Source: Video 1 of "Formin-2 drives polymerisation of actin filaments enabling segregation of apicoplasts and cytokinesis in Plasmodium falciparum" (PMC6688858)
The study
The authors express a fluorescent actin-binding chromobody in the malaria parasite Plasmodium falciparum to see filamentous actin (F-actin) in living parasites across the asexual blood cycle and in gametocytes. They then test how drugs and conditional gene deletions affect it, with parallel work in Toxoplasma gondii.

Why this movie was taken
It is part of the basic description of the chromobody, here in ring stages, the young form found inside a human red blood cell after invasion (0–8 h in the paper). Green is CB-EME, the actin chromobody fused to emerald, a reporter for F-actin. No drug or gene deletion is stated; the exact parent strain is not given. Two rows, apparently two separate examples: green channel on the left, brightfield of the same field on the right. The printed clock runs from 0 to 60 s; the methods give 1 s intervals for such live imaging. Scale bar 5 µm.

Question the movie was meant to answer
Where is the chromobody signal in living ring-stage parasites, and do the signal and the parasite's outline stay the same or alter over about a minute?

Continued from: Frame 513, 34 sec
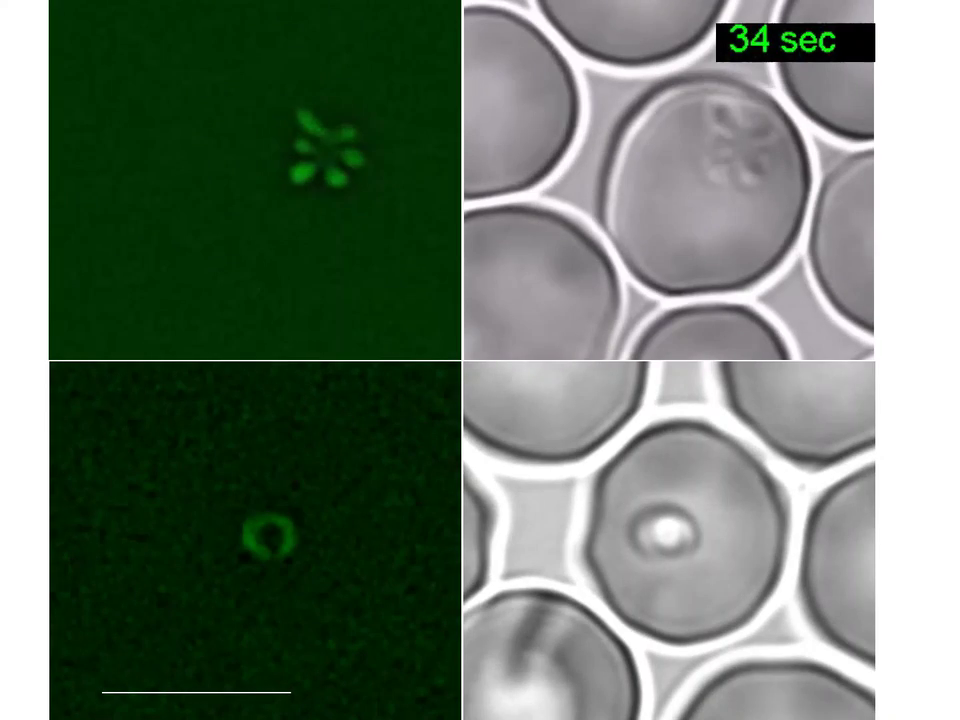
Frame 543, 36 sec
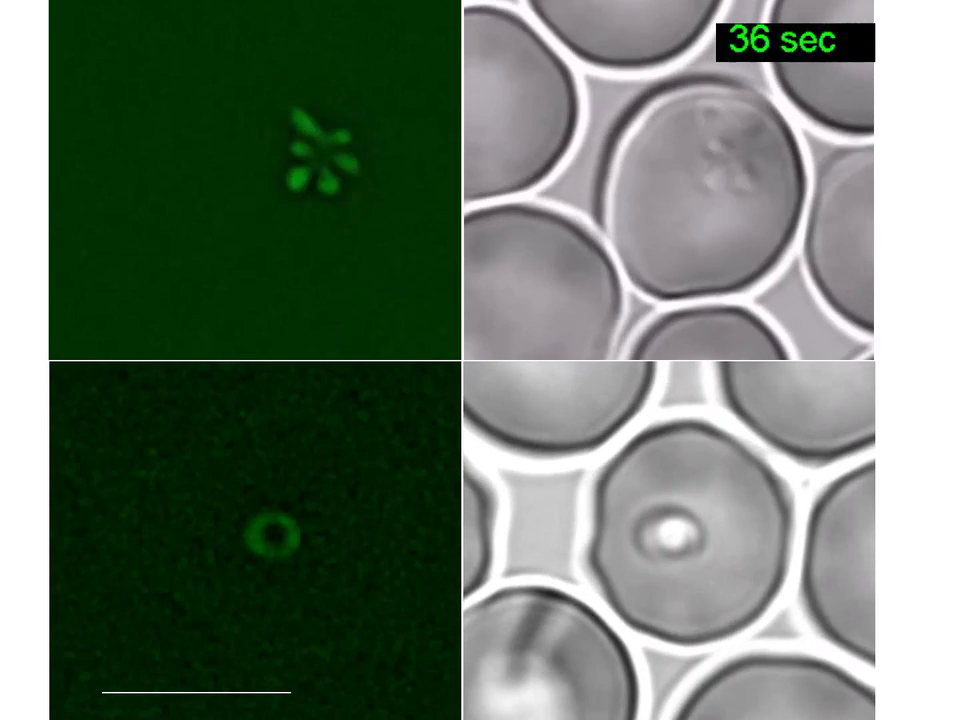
The amoeboid parasite pauses its rocking and mainly drifts with its red cell. All six branches shift about 0.1–0.2 µm the same way, close to the host's own displacement, and any residual rotation is only a few degrees, too small to count as another reversal. Within this fixed layout the limbs still flex. The side limb beside the arm stretches from a round spot into a short bar, and the shrunken limb facing it returns as a club, so that limb had not been lost. Several branches now taper toward the dim centre, the best sign yet of narrow cytoplasmic necks meeting there. In brightfield the lobes lose contrast, and the arm and side limb turn from dark to faintly bright, as a tilt through focus would make them; cortical actin forces remain possible.

The compact parasite's rim is closed again within about a second, its brightfield outline unchanged throughout. The brief C-shape was therefore probably weak signal or tilt rather than an opening, and gives no evidence that F-actin disassembled there. Its host is what changes shape: the flank now curves inward by roughly 0.1 µm beside a blunt corner, while the parasite does not follow.

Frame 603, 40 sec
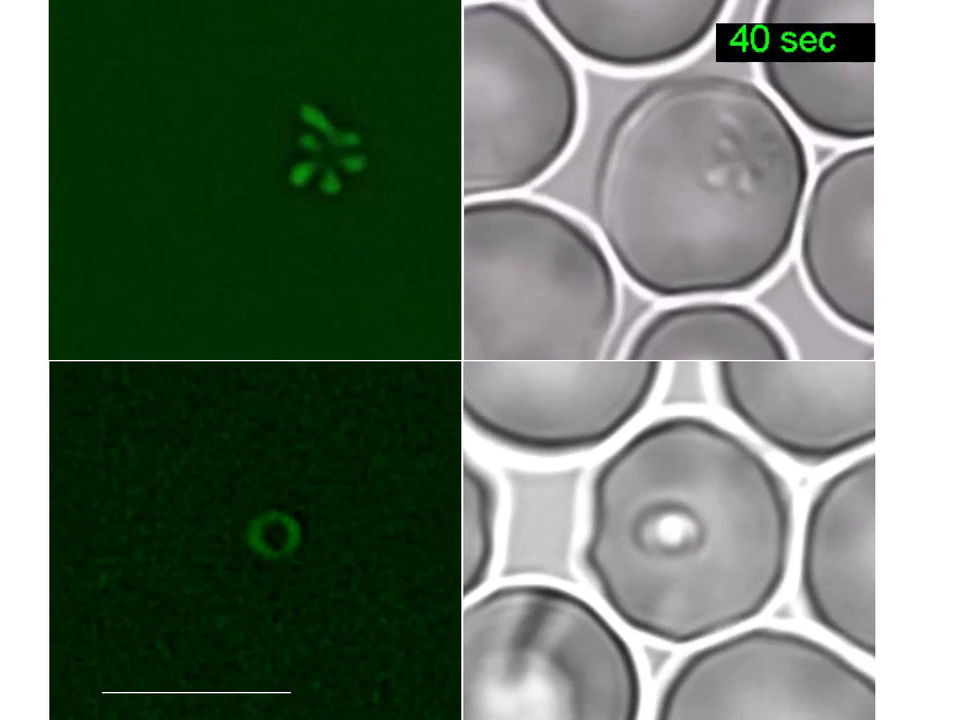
The amoeboid parasite resumes its rocking after the pause. Over about four seconds its arm and five chromobody-rich lobes turn clockwise by very roughly 5–10° and shift by up to about 0.2 µm within a red cell that moves about 0.1 µm in another direction, so host drift does not explain this shift. The reversal again fits undirected rocking, whether thermal or from cortical forces. The arm's inner end now runs into the neighbouring lobe in the shallow V seen earlier, while the side limb rounds up from a bar. The arm and side limb, dark in brightfield for much of the first half-minute, now stay bright, as if that side of the parasite had tilted through focus; the V probably shows limbs overlapping or bending together rather than fusing.

The compact parasite's host deforms more than the parasite does. The dip in its flank, already present before this interval, becomes a clearer notch, and a faint brightfield spot appears near the host margin. A neighbouring red cell moves closer on another side only afterwards, so its contact is unlikely to have started the dip. The parasite's rim stays closed and becomes slightly rounder, so local bending of the host edge is not visibly transmitted to it. The slightly fainter rim is not evidence of F-actin loss.

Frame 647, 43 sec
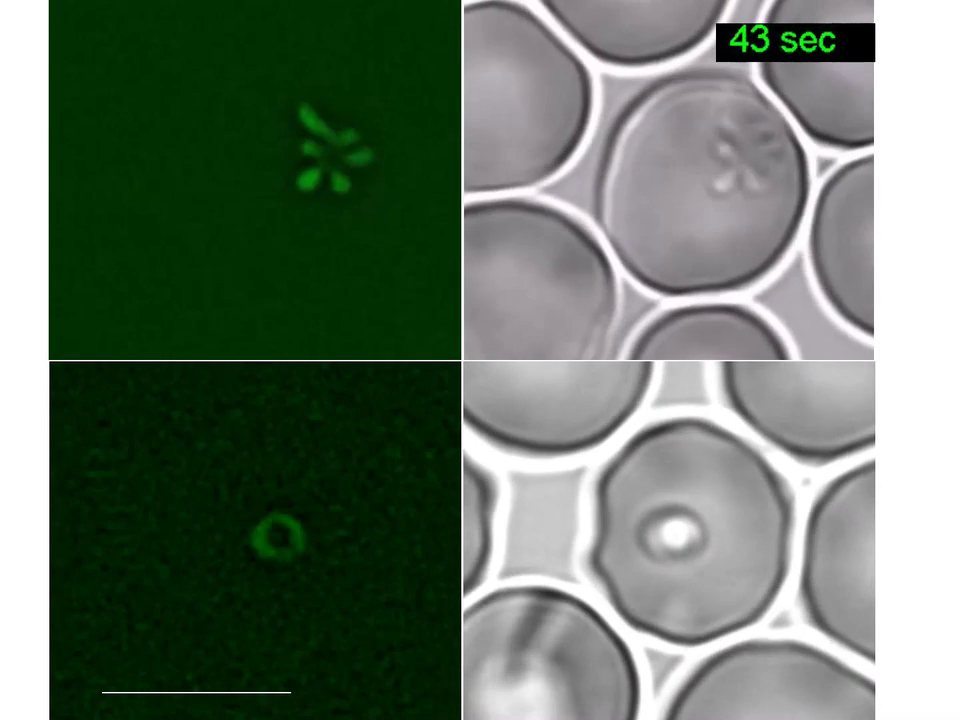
The amoeboid parasite rocks back counterclockwise, reversing its last swing while its red cell hardly moves or turns. Its six branches keep their order and turn by very roughly 5-15° about the dim centre. The two lobes opposite the arm travel furthest, about 0.2-0.3 µm, while the arm and its neighbour stay almost in place, still joined in the shallow V. That could mean the arm side is briefly held, perhaps by a tight fit near the host edge. Earlier it was the brightest lobe that stayed put, which speaks against one permanent anchor.

The side limb stretches again from a spot into a bar aimed at the centre, a change it has made before. The radiating lobes also sharpen in brightfield, so tilt may contribute, and no new F-actin assembly need be inferred.

The compact parasite shifts with its host, whose notch persists. Its rim looks thicker on one side in the latest frame, but its brightfield outline is unchanged, so this is probably noise or tilt rather than F-actin redistribution.

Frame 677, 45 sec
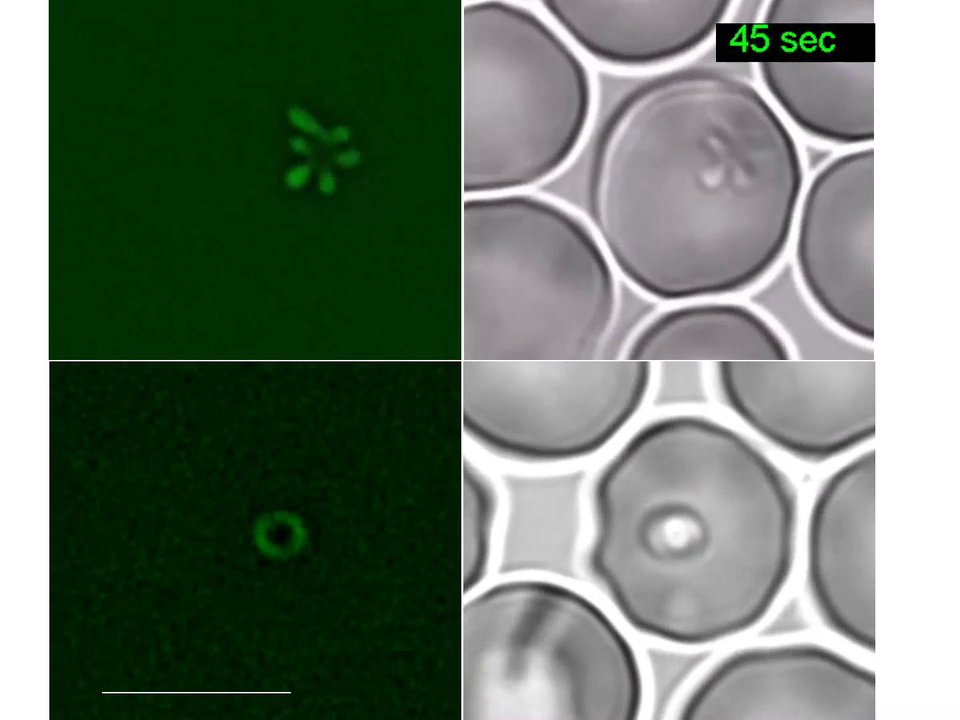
The amoeboid parasite mostly drifts with its red cell over these two seconds while its limbs bend independently. All six branches move the same way by about 0.2-0.4 µm, and the host itself drifts roughly 0.2 µm in that direction, leaving only about 0.1 µm of movement inside it. The arm swings counterclockwise by very roughly 15°, mainly in the first second, whereas several other lobes turn slightly clockwise, if at all. This is therefore flexing at the arm's base rather than another turn of the whole body. The arm still meets its neighbour in the shallow V. The side limb shortens again from a bar to a spot as the brightfield lobes lose contrast, so tilt may contribute. Thermal bending of a soft limb or local cortical actin forces could move the arm; the movie cannot separate them.

The compact parasite's rim is evenly thick again, its centre open and its brightfield outline nearly unchanged. The brief one-sided thickening did not last, which supports noise or tilt over lasting F-actin redistribution.

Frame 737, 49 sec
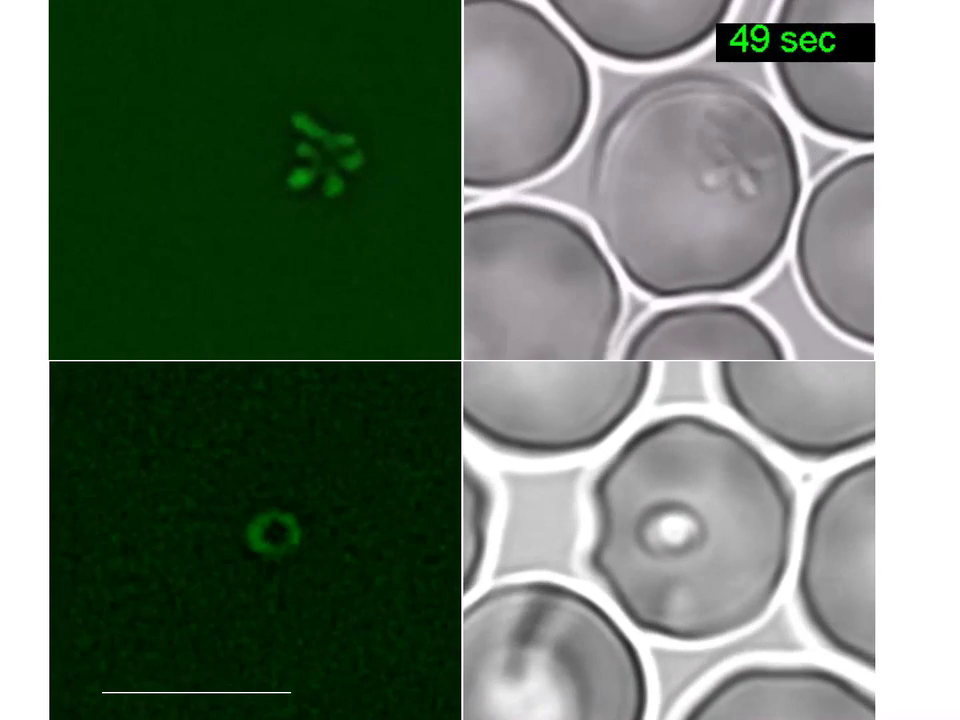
The amoeboid parasite holds its spread and its orientation overall while its arm flexes. The branches lie as far from the centre as before, and their shared rotation over four seconds is only a few degrees back and forth. The arm and five chromobody-rich lobes shift about 0.1–0.2 µm within a red cell that shows little net movement, and the brightest lobe moves least, as it did earlier. The arm first steepens by roughly 10° clockwise, then swings back by about as much within two seconds, while its inner end stays joined to its neighbour in the shallow V. A reversible swing about this base fits bending of a soft limb better than fusion or regrowth. The brightfield lobes are clear midway, then blur on the arm side as part of the host rim loses contrast, so tilt probably contributes; cortical actin forces remain possible but unproven.

The compact parasite's rim shows a gap on one side at 48 s that closes by the next second, while its brightfield outline stays intact. This repeats the earlier C-shape in the same, usually faint sector, so it probably reflects weak signal or tilt there, although brief local F-actin turnover cannot be excluded.

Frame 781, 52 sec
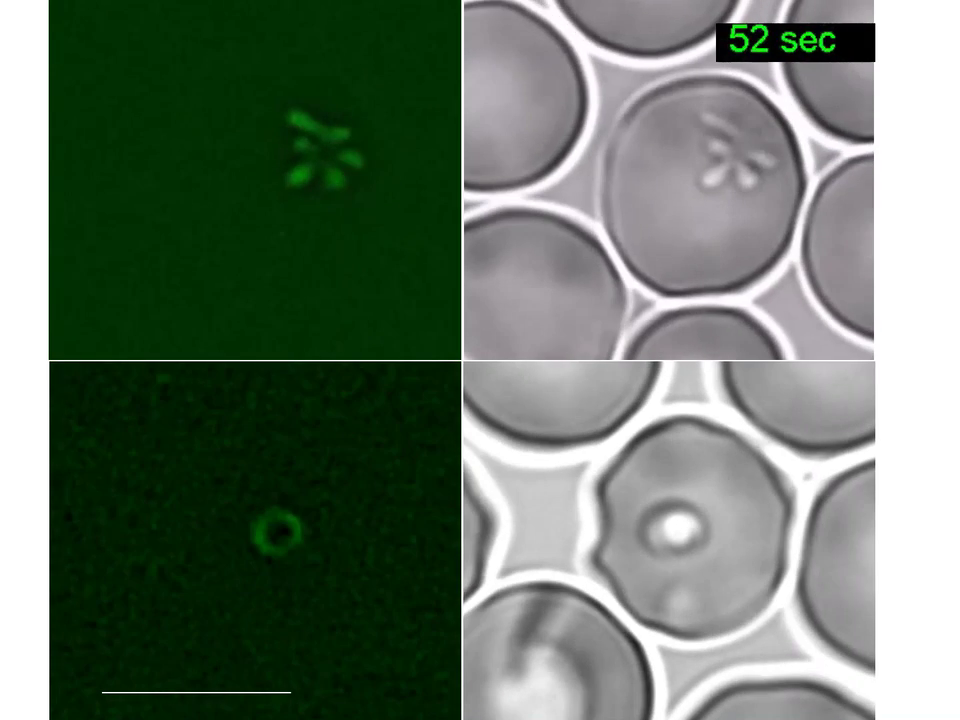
The amoeboid parasite keeps all six branches, while its red cell probably tips slightly and brings more of them into optical register. In brightfield, refractility spreads from two or three lobes to five, including the arm, over about two seconds, and these match the chromobody branches. The host's faint double rim sharpens at the same time, yet several neighbouring cells stay equally sharp, favouring local tilt over a change of focus across the field. Because the chromobody pattern barely changes meanwhile, the new contrast is not new branching or F-actin assembly.

The branches make one short counterclockwise turn of roughly 9° at about 50 s and then turn more than half of it back, so little net rotation remains. The lobe beside the arm moves about 0.2–0.3 µm toward it, tightening their V and opening a gap to the next lobe. This reversible pairing suggests soft bending or overlap, whether thermal or driven by cortical actin.

The compact parasite becomes rounder and shifts by about 0.1 µm, but its rim stays closed and its centre open; its slight dimming is not evidence of F-actin loss.

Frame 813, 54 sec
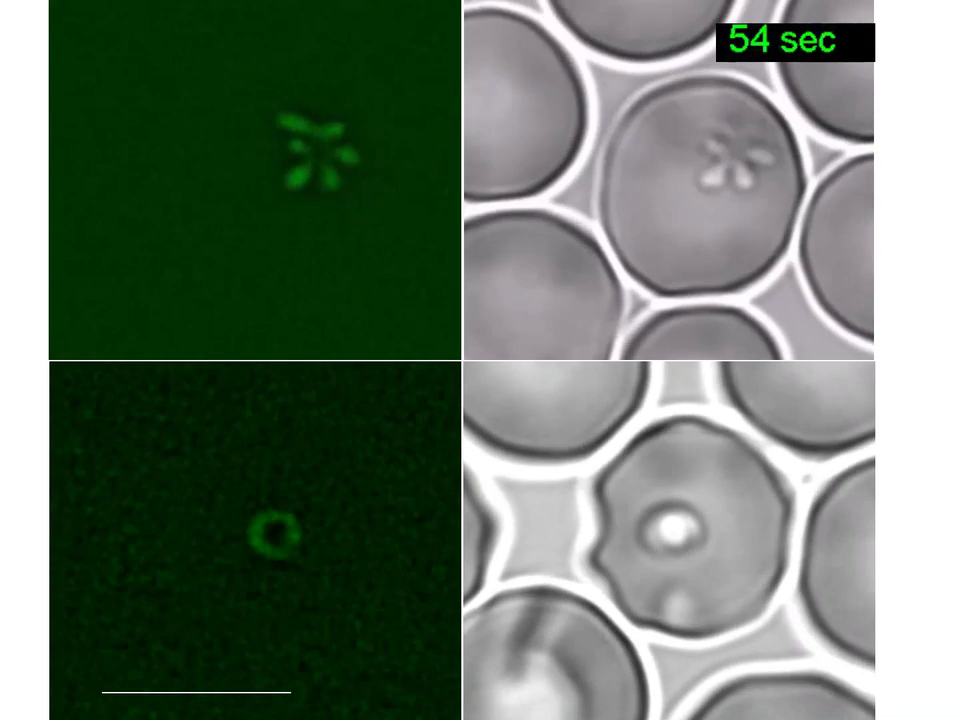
The amoeboid parasite rocks slightly counterclockwise again, bending most on its arm side. Its six branches keep their order while the arm and the lobe paired with it in the V swing about 0.2 µm. The brightest lobe barely moves, as in several earlier intervals, and the host outline shifts less than 0.1 µm. A small turn of very roughly 5° fits, added to flexing and a slight displacement. The brightest lobe may therefore sit near the parasite's pivot or be loosely held by its surroundings, though nothing here shows an attachment.

Refractility recedes from the arm and weakens on nearby branches in about a second, yet the chromobody still marks the arm clearly. The recent spread of brightfield contrast was thus reversible, which fits tilt better than thickening of the cytoplasm. Thermal motion could drive this rocking; cortical actin forces remain possible.

The compact parasite's rim again shows a one-second gap, at 53 s, in its usual faint sector, then closes. Its centre stays open and its brightfield outline unchanged, so the ring architecture still holds despite uneven, weakening signal. In its host, the spot near the margin has become distinctly brighter in brightfield, without chromobody signal.

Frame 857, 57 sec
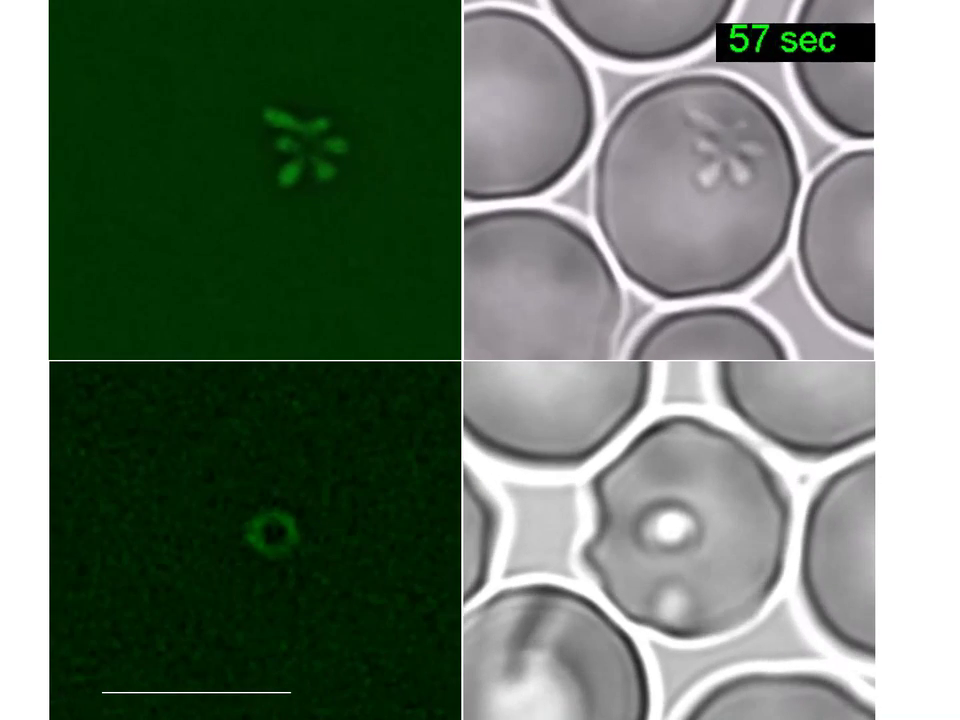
The amoeboid parasite makes another slight counterclockwise rock while drifting partly with its host, its displacement mostly in the last two seconds. All six branches keep their order and move about 0.2–0.4 µm, of which the red cell's own drift explains roughly 0.12 µm. The remainder fits a turn of very roughly 5–10° plus a small displacement. The brightest lobe now travels too, which weakens my suggestion that it is a pivot or loosely held.

The side limb elongates from a spot toward the centre, and the arm, still joined in its V, reappears in brightfield as a thin streak. Because the chromobody marked the arm throughout, this is probably tilt rather than new F-actin. Thermal motion suffices, though cortical actin forces are not excluded.

The compact parasite's rim dims and becomes slightly angular, within earlier variation, but stays closed around its open centre. Its host's notched edge draws out into a small point, while the brightfield spot near the host margin keeps brightening without chromobody signal; it may be a membrane fold or spicule. The parasite's outline again does not follow its host's.

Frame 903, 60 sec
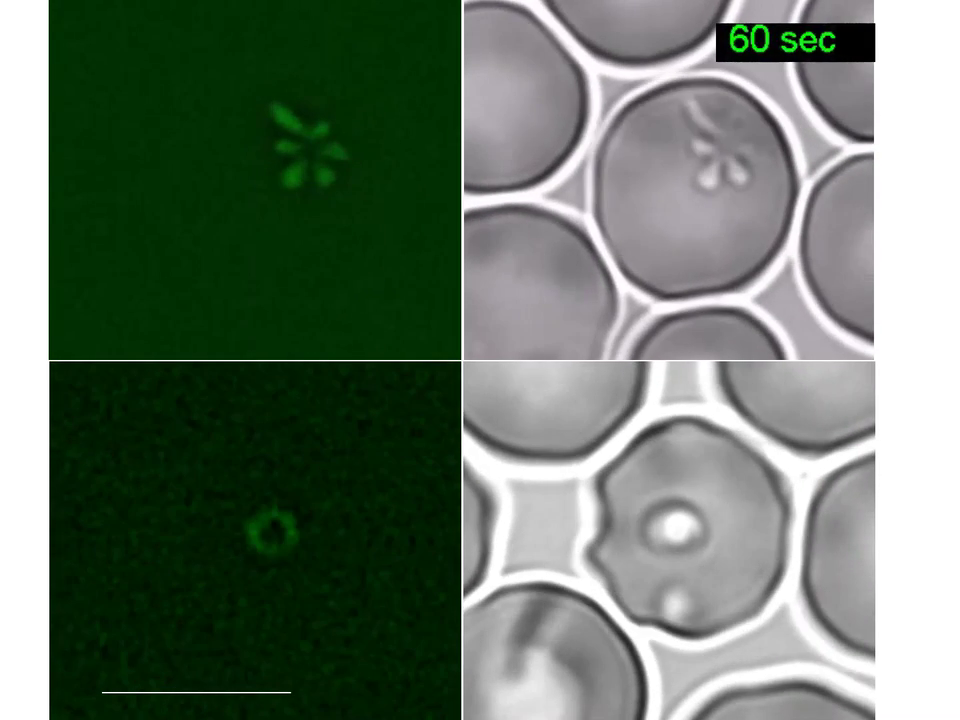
The amoeboid parasite flexes most at its arm, which swings clockwise by very roughly 20°, mainly between 58 and 59 s, while its host barely moves. The other branches shift about 0.1–0.2 µm without a consistent net turn, so this is mainly limb bending. The arm keeps its length and its inner end still meets the neighbouring lobe, so their V deepens rather than opens; one base flexing under both limbs would look like this. That neighbourhood briefly shows a dark brightfield spot at 59 s while the lobe still carries chromobody signal, as a tilt or focus change could produce.

The compact parasite's rim briefly gains a small point, then becomes dimmer and patchier around its still-open centre. Its brightfield outline lacks a matching protrusion, so noise is likely, although brief F-actin turnover is possible.

Over the minute, one parasite keeps six chromobody-rich branches while flexing and rocking, and the other keeps its ring. Chromobody signal persists throughout both bodies, but without resolved filaments or an actin perturbation, the movie cannot show whether F-actin drives the movement or merely travels with pliable cytoplasm.

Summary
Two young *Plasmodium falciparum* parasites, each inside a red cell, hold different body plans for a minute. The parasite makes the chromobody, so the signal reports its own actin plus unbound probe. From other work, ring stages lose the stiff inner membrane complex of the invading form and become pliable, often amoeboid, with motile limbs (PMC10653860, PMC12116788).

The amoeboid parasite carries an arm and five lobes around a dim centre at 0 s and keeps all six in order through 60 s. It rocks as a unit while its host barely turns: clockwise by about 14° (0–3 s), counterclockwise by about 28° (9–16 s), clockwise by about 33° (16–22 s), counterclockwise by about 19° (22–27 s), then in smaller reversals. Its orientation stays within about 35° overall. The branches also draw in by about 14% at 12 s and spread out again from about 20 s. Limbs bend individually, most clearly the arm at 58–59 s. Limbs that fade return in place, so tilt or focus probably explains much of this.

The compact parasite keeps a rim around a chromobody-poor centre. One-second gaps (34, 48, 53 s) fall in the same faint sector and close again. Its host's flank starts to dip at about 30–36 s and becomes notched. Both signals fall to about a third of their starting value along similar courses, which fits bleaching.

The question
The movie answers this partly. Chromobody signal lies within the parasites: throughout the branches of one, strongest in its lobes, and in the rim of the other (0, 18, 34, 45 and 60 s). The overall layouts persist, but the amoeboid outline alters within seconds by flexing and rocking (0–3, 9–22, 32–34, 57–60 s). The compact outline varies only slightly, and its patchiness at 34 and 60 s may be weak signal or noise.

The movie does not show how much signal is F-actin, because no filaments are resolved and no free-fluorophore control is present. In the same study's Video 3, the chromobody does show bright strands in untreated, pigment-containing parasites and a smoother signal with cytochalasin D. The rings here show no such strands, which does not exclude short filaments. The movie also cannot show whether actin causes the movement. Two parasites cannot establish how common either form is.

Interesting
1. Six branches keep their order while bending. Electron microscopy of other rings shows all limbs joined to one central section, with the nucleus sometimes spread over several limbs (PMC12116788), so here too they are probably cytoplasmic lobes joined by narrow necks. I am fairly confident that this is one parasite, but unsure what fills the dim centre and gaps. DNA and membrane markers with fast 3D imaging, or electron tomography, would test this.

2. The amoeboid parasite rocks back and forth without its host turning, yet its orientation stays bounded. A rough estimate suggests a freely rotating body this size would wander further in a minute, so something probably confines it, perhaps the vacuole or a contact with the host membrane. Thermal motion or fluctuating cortical forces could drive the rocking. Other work is mixed on actin: jasplakinolide blocks the change to amoeboid shape (PMC12116788), but in this study's Video 6, multilobed trophozoites keep their lobes and still change angle in cytochalasin D. I am confident of the rocking, but not its cause. Tracking rotation and bending with and without actin inhibition, actin deletion or ATP depletion would separate them.

3. The compact parasite's host gains a notch (dip from about 30–36 s, pointed by the mid-50s) and a spot near its margin that appears at about 38 s and brightens to 60 s, while visible neighbours stay comparatively smooth and the ring holds. Infection, light damage or contact could be deforming the host membrane, although the dip precedes the approach of a neighbouring cell at 40 s. I am confident of the deformation, but its link to infection is a guess. Comparing infected and uninfected cells at several light doses, with a membrane dye, would test it.

